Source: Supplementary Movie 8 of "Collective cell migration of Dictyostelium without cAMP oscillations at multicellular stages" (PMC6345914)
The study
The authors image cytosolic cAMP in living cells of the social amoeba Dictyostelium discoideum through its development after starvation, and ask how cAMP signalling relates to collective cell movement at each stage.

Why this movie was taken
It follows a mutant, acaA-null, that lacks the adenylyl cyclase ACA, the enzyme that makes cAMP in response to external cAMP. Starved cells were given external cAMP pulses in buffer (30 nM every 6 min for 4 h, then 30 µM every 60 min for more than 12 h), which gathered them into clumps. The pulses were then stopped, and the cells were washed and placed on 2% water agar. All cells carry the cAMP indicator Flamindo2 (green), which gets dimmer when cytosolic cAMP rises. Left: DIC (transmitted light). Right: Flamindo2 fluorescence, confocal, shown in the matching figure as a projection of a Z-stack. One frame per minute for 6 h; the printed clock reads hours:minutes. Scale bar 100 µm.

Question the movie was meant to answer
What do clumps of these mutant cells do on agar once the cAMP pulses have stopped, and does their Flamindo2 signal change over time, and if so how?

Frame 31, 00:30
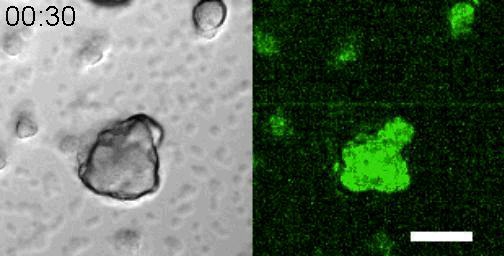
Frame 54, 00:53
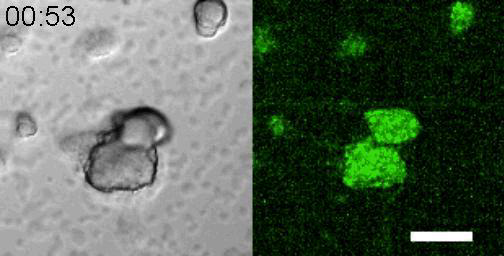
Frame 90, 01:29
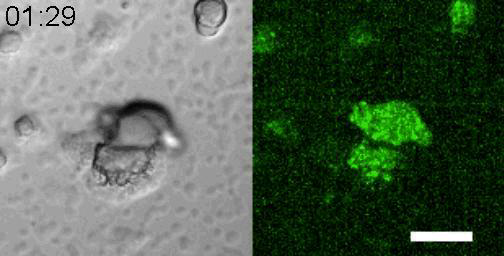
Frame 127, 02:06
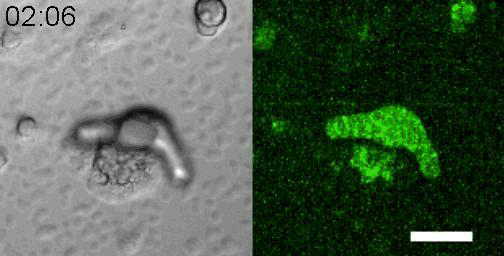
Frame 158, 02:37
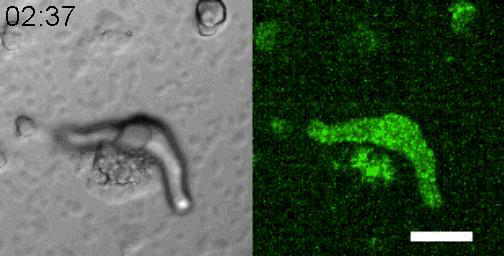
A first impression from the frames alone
Cells break symmetry, elongate and steer as a group without ACA, external pulses or a visible Flamindo2 wave. The frames show a lobe, a finger, a sharp turn and steady advance for hours, with no dim band travelling along the tissue. Relayed cAMP is the standard guidance cue in aggregation and mounds (established knowledge), so another cue probably holds the group together and sets direction, such as contact following, adhesion or sheath confinement. Small or faster cAMP changes, or a steady level from ACR, are not excluded.

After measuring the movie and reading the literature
Slug forms and crawls without its cAMP-relay enzyme
In the one clump filmed, slime mould cells lacking the enzyme that relays cAMP still stretch into crawling slugs with no travelling cAMP wave that the sensor can see, which is the source paper's own conclusion, and the movie does not show what guides the cells instead.

What cannot be tested comes first. There is one elongating mutant clump in one movie, no cell can be followed, and there is no reference colour. What guides these cells is therefore unknown from this material.

The observation itself is real. A clump of acaA-null cells, washed free of cAMP pulses, raises a lobe within about half an hour, draws out an arm advancing at 1.1-1.2 µm/min, and hooks sharply at about frames 160-180. Two corrections are needed. A second arm grows the opposite way, and after frame 270 the body parts into two slug-like pieces and a bright remnant. The right tip also leaves the field near frame 225.

Is a wave missing? Along the body, with shared changes removed, the mutant shows no travelling component above the shuffle level, while artificial waves of 5% depth in several patterns are recovered. The same code finds the wild-type mound waves in three of three windows, but misses the nearly synchronous tight-mound oscillation in two of two. That gap is covered by patch spectra, which see the tight-mound oscillation strongly and nothing similar in the mutant. There is nevertheless a small body-wide ripple, about 1.75% at 6.2 min, close to the normal cAMP period. Cells outside the body share it in size and phase, and subtracting them leaves 0.3%, so it is most simply instrumental, though each outside region alone is too noisy to prove it. Waves below about 3-5%, and the clipped early frames, remain open.

What does it mean? That ACA relay is dispensable follows mainly from the genotype and from the authors' finding that 13 such clumps did not respond to added cAMP. The absent dim band adds little: Flamindo2 shows no obvious waves in wild-type slugs either, where a FRET sensor did find them. Contact following, adhesion and sheath confinement are plausible but untested. The turn could be mechanical, so steering towards a cue is not shown. Residual cAMP from another cyclase is open; the authors cite that losing both ACA and ACB blocks normal bodies.

The source paper's title, Fig. 5b-e and Discussion already give the finding, its interpretation and the same alternatives. What is left is the division of one two-armed clump, without a matched control. I score the finding low.

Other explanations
1. Small cAMP signals from ACR/ACB or ACG. For: authors cite that acaA/acrA loss blocks normal bodies even with active PKA; Singer et al. leave this open; a synchronous signal of up to about 1.75% is not excluded by the movie alone. Against: no travelling wave at 5%, no response to added cAMP (Fig. 5c). About 0.3 for a guiding role, higher for a permissive one.
2. Other diffusible cue or taxis. For: pterin and Ca2+ suggested by the authors; imaging light may steer phototactic slugs (established knowledge). Against: the two arms leave in opposite directions. About 0.2.
3. Mechanical turn. For: tip out of focus and probably raised, preparation may confine it (inference). Not tested. About 0.3 for the turn alone, so 'steering' to a cue is not shown.
4. Sensor or imaging blindness. For: early clipping, no reference channel, 1-min sampling, and the kymograph missed wild-type tight-mound oscillation. Against: patch spectra catch that oscillation at the same sampling and mutant patch spectra show none of that size. About 0.1 for large waves missed; high for waves below 3%.

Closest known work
Nearest: PMC6345914 (source, opened): same clump, claim and proposed alternatives. Left as new: only the path, speeds and division of this one clump.
PMC6478855 (Singer et al. 2019, opened by passages): Epac FRET detects periodic cAMP waves in wild-type slugs, the opposite view; AK3 slugs (no ACA, PKA-C overexpressed) migrate, and whether they have cAMP oscillations or another guidance is left open. Differs: PKA route, no FRET in ACA-less slugs.
PMC7213982 (2020, opened by passages): contact following in non-chemotactic KI cells, with tgrB1-null tested; same alternative cue, but 2D bands.
PMC9300675 (opened by passages): relay-dependent calcium waves disappear at the slug stage; slugs touching agar show calcium bursts.
PMC3488011 (not opened, abstract): caffeine causes multiple tips and AcaA levels fall then.
PMC12088058 (not opened, abstract): slug phototaxis.
Source refs 32 and 19 (earlier pulsed acaA-null and PKA-active work) not opened.

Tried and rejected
(a) A 6.1-6.2 min body ripple as a cAMP rhythm: judged common mode, since pooled outside cells share size and phase and subtraction leaves 0.3%, and Movie 7 has similar ripple in DIC. Single outside regions are not significant alone, so this is likely, not proved.
(b) The fall in body signal as rising cAMP: a neighbour clump that does not elongate falls as much or more.
(c) My earlier 3% limit for any wave: narrowed to one-way 150 µm waves; 5% for the other patterns tried, and synchronous oscillation is outside the kymograph's reach.
(d) Stage drift by image registration gave inconsistent shifts and was not used.
(e) Left-arm tracking after about frame 185 merges with a neighbour clump and was not used.

